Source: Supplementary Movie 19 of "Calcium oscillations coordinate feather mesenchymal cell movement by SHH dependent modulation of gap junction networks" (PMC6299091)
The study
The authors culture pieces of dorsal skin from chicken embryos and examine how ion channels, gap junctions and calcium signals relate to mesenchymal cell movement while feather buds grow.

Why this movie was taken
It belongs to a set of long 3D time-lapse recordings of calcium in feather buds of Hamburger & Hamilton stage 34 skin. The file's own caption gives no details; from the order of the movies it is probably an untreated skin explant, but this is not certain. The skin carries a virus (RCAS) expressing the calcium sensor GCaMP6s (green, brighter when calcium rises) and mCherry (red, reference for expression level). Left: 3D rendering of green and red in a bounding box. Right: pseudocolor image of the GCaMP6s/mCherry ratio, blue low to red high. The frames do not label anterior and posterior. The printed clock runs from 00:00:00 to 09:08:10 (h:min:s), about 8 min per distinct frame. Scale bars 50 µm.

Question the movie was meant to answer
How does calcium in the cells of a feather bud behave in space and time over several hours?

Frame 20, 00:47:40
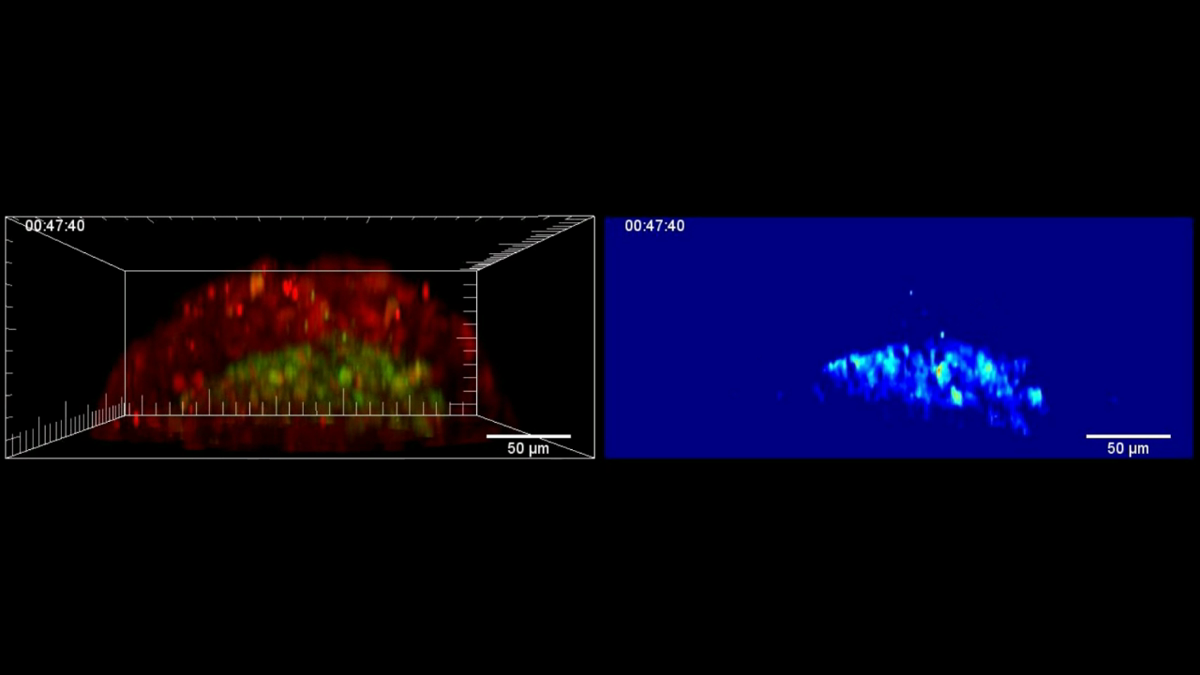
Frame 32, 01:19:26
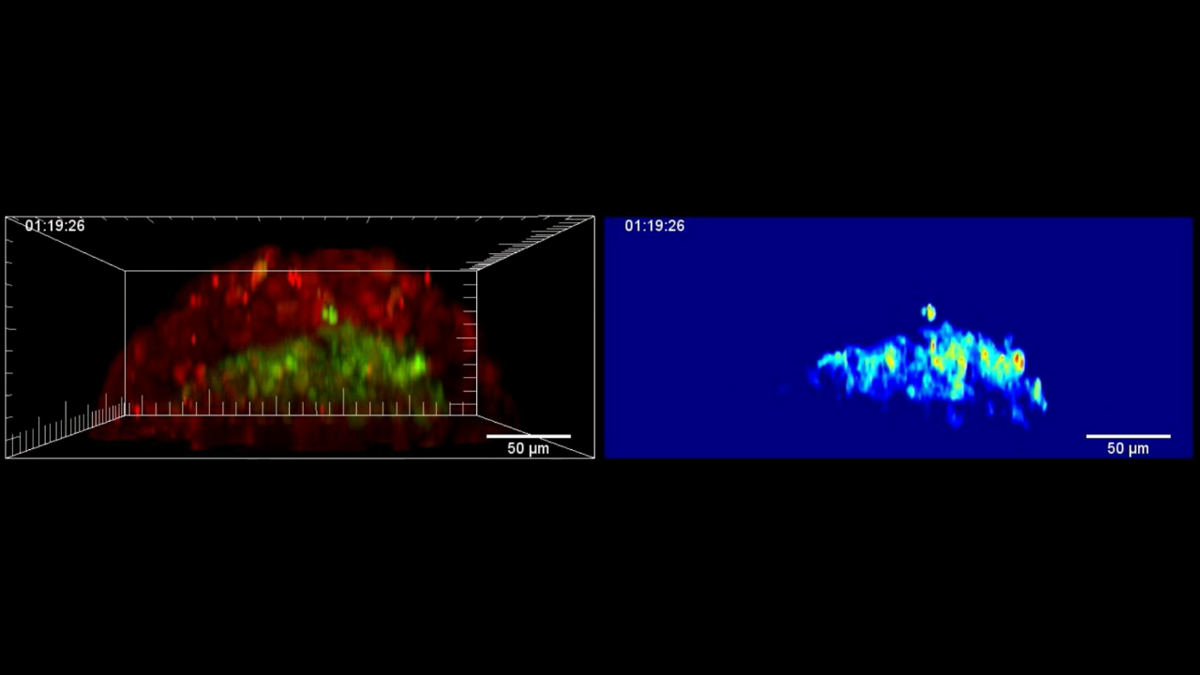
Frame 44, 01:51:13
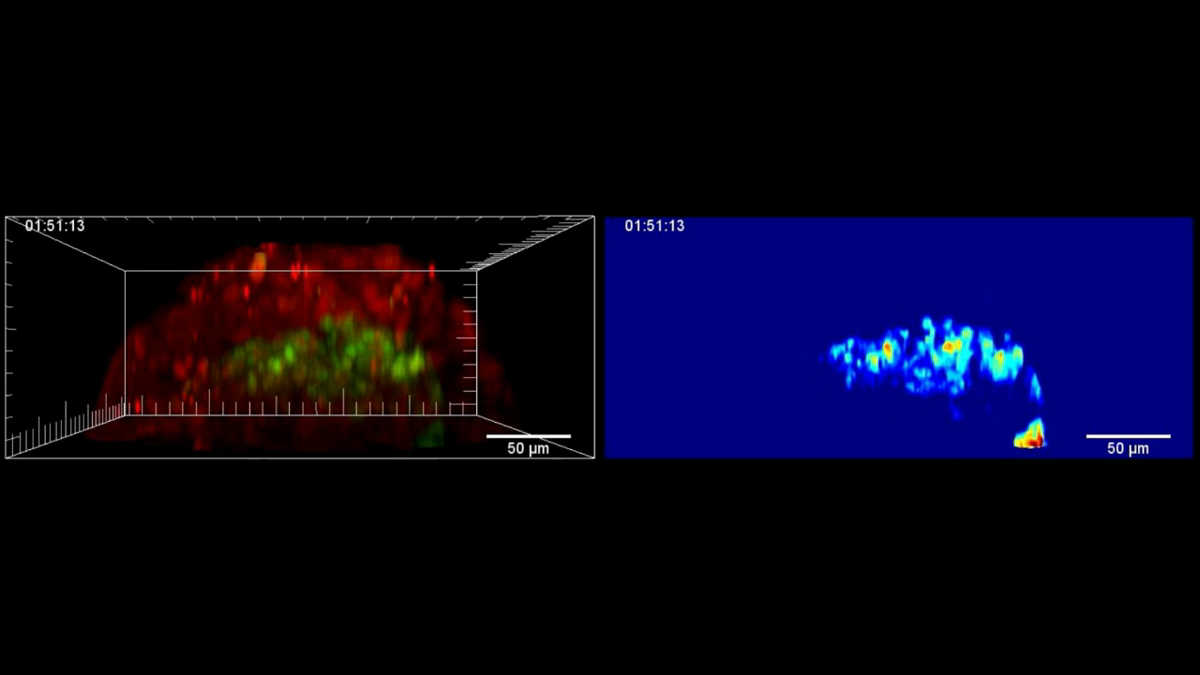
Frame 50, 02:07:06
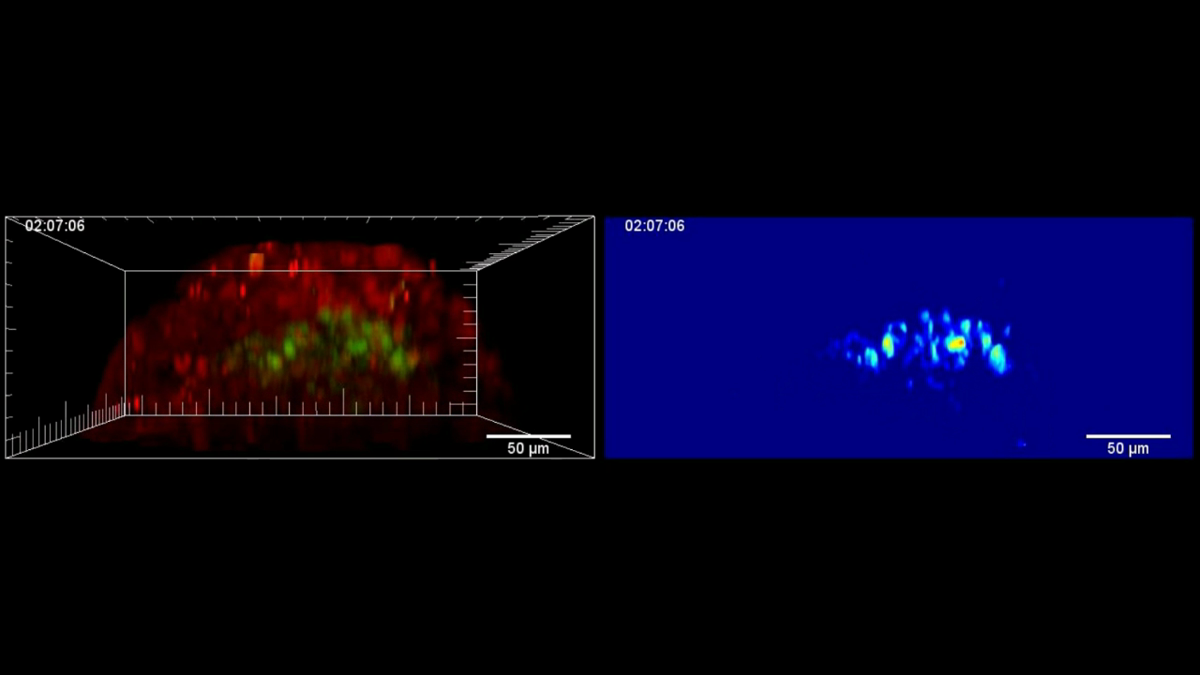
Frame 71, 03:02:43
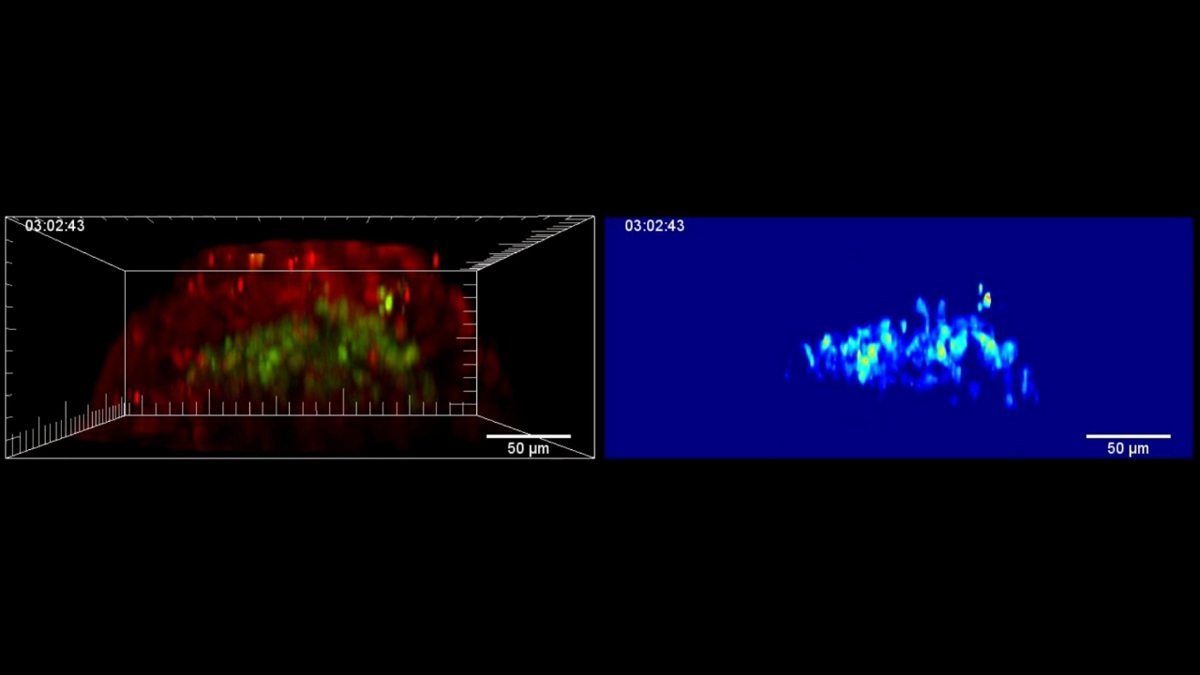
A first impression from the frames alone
One radial line near the midline is used repeatedly: early flashes, a long-lived finger, then a column into the cap. Seen: small cell clusters flash just above the core at about 00:40 and again at 01:11-01:35. From about 01:11 a vertical finger of active cells stands on the upper margin at nearly the same lateral position. It is still detectable through the trough (02:15-02:47) and lasts to about 06:29. The column that enters the cap at 04:38-06:21 rises directly above this finger. Faint cap specks reappear on almost the same line near 06:45 and 08:04. The notes treat these as separate events. Inference: one persistent structure, such as an elongated cell, a coupled chain, a vessel or a nerve, may carry or permit activity across a boundary that is otherwise silent. Vertical elongation could be exaggerated by axial blur, and different depths could line up in projection.

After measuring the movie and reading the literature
Separate calcium events line up only in projection
Several calcium events near the middle of one growing feather bud look stacked on a line in the 3D view, but a slice through the same recording contains the "finger" and not the later column or most of the earlier flash, so a single conducting structure is not supported, although contact outside the slice cannot be excluded.

What could not be tested comes first: there is no z-stack, no cell marker, no second untreated explant, and frames are 8 min apart. The result concerns one bud.

The first reader saw flashes, a finger and a column stacked near the midline and proposed one structure carrying activity from the mesenchymal core into the silent cap. Most single events are real: flashes at 40 min spread over 13 µm, a spot at 71-95 min, an active roof cell from about 64 min, and a thin column in the cap at 14 time points, 278-381 min. The column is a true sensor change: green rises about tenfold in one step while red hardly changes and the flanks stay dark.

The single line is not supported. An 18 µm XZ slice of what appears to be the same recording shows the finger as a round cell at the mesenchyme roof, tracked for 127 min; then the tracked peak jumps. In that slice the column is absent at 14 of 14 time points, while the roof beneath is bright in the same frames. The flash is absent in 4 of 5 frames; the fifth is undecided because the rising roof cell enters the box. Flash and column are thus at other depths than the slice that holds the finger. This meets the reader's depth criterion for the visible parts, but column and finger touch in projection, and contact outside the slice is not excluded.

The midline is not special. A position 60-70 px to the right has cap activity in 40-46 of 70 frames, against 39. Clustering is no tighter than chance for 14 hand-listed events or 15 segmented ones, and in 0 of 3 treated buds does a line exceed chance.

I infer perspective stacking of separate events in two tissues. The cap is probably epithelium, given the boundary in Figs 1b and 2a. Long thin objects are common under cyclopamine, but rare with nifedipine, so blur alone may not explain the column's length. A nerve is unlikely, as the paper finds neurites only in mesenchyme beneath buds. A melanocyte or periderm cell is possible.

Fig. 5a shows the hot roof cell without comment; Fig. 7d shows scattered events under cyclopamine. The column is not described in what I could read; supplementary figure images were not viewable. The nearest known result is a roughly 40-min calcium rise in single mouse granular cells. What is left is one longer, taller event in a feather bud, of unknown cell type and cause.

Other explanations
1. One coupled chain from mesenchyme into epithelium, tilted out of the slice: about 12%. For: projected contact during all of the column's life. Against: absent from the slice in 14 of 14 frames; the column appears in one 8-min step with no resolved ascent, though a faster spread would not be seen.
2. Nerve or vessel: about 3%. The paper reports neurites as very rare and only in mesenchyme beneath the buds. Vessels were not examined.
3. Imaging artefact making the column (focus, mCherry loss, splice): about 3%. Red steady, flanks dark, 14 time points.
Remaining about 2%: other.
Separate question, the column's identity: melanocyte or periderm cell (VIM-positive cells in epithelium) about 20%, ordinary epithelial cell otherwise; no marker.

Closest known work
Nearest: PMC5919969 (opened). In mouse skin single granular cells hold raised calcium for about 40 min before cornification, and basal cells show single-cell, clustered and radially spreading spikes of seconds. Same: long calcium rise in a lone epidermal cell. Differs: adult mouse, most apical granular cells; here an embryonic feather bud, about 105 min, tall object, no known fate.
PMC10140546 (opened): mouse basal layer, mostly isolated single-cell events, no lasting hotspot domains over 24 h; events are brief.
PMC6299091 (source, opened): sporadic and synchronised mesenchymal calcium in the same bud; no cap column described.
PMC8214094 (abstract only): current and feather orientation; no such event in the abstract.
Left as new: one long, tall calcium event in the cap of one feather bud.

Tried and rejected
- Column depth from Movie 20 by perspective: only one fiducial, y direction ambiguous, not used.
- XY-section spot (40-127 min) as the 71-95 min flash: positions did not fit.
- Splice, bleaching or focus as cause of the column: rejected.
- One finger object to 06:29: tracked peak jumps at about 199 min.
Measurements against or weakening my reading: 37 and 16 active XZ pixels in the flash box at 95 and 103 min; 21, 25 and 6 XZ pixels in the top band at 238, 246 and 254 min, where the finger's top reaches it before the column exists; finger prediction misses by about 5 px, sometimes about 10; the automatic event list merges flash and finger. In the control cap 7 of 9 long thin frame-objects are the column itself, and nifedipine gives only 2, both 25-26 px, so unusual length is not fully explained by blur.

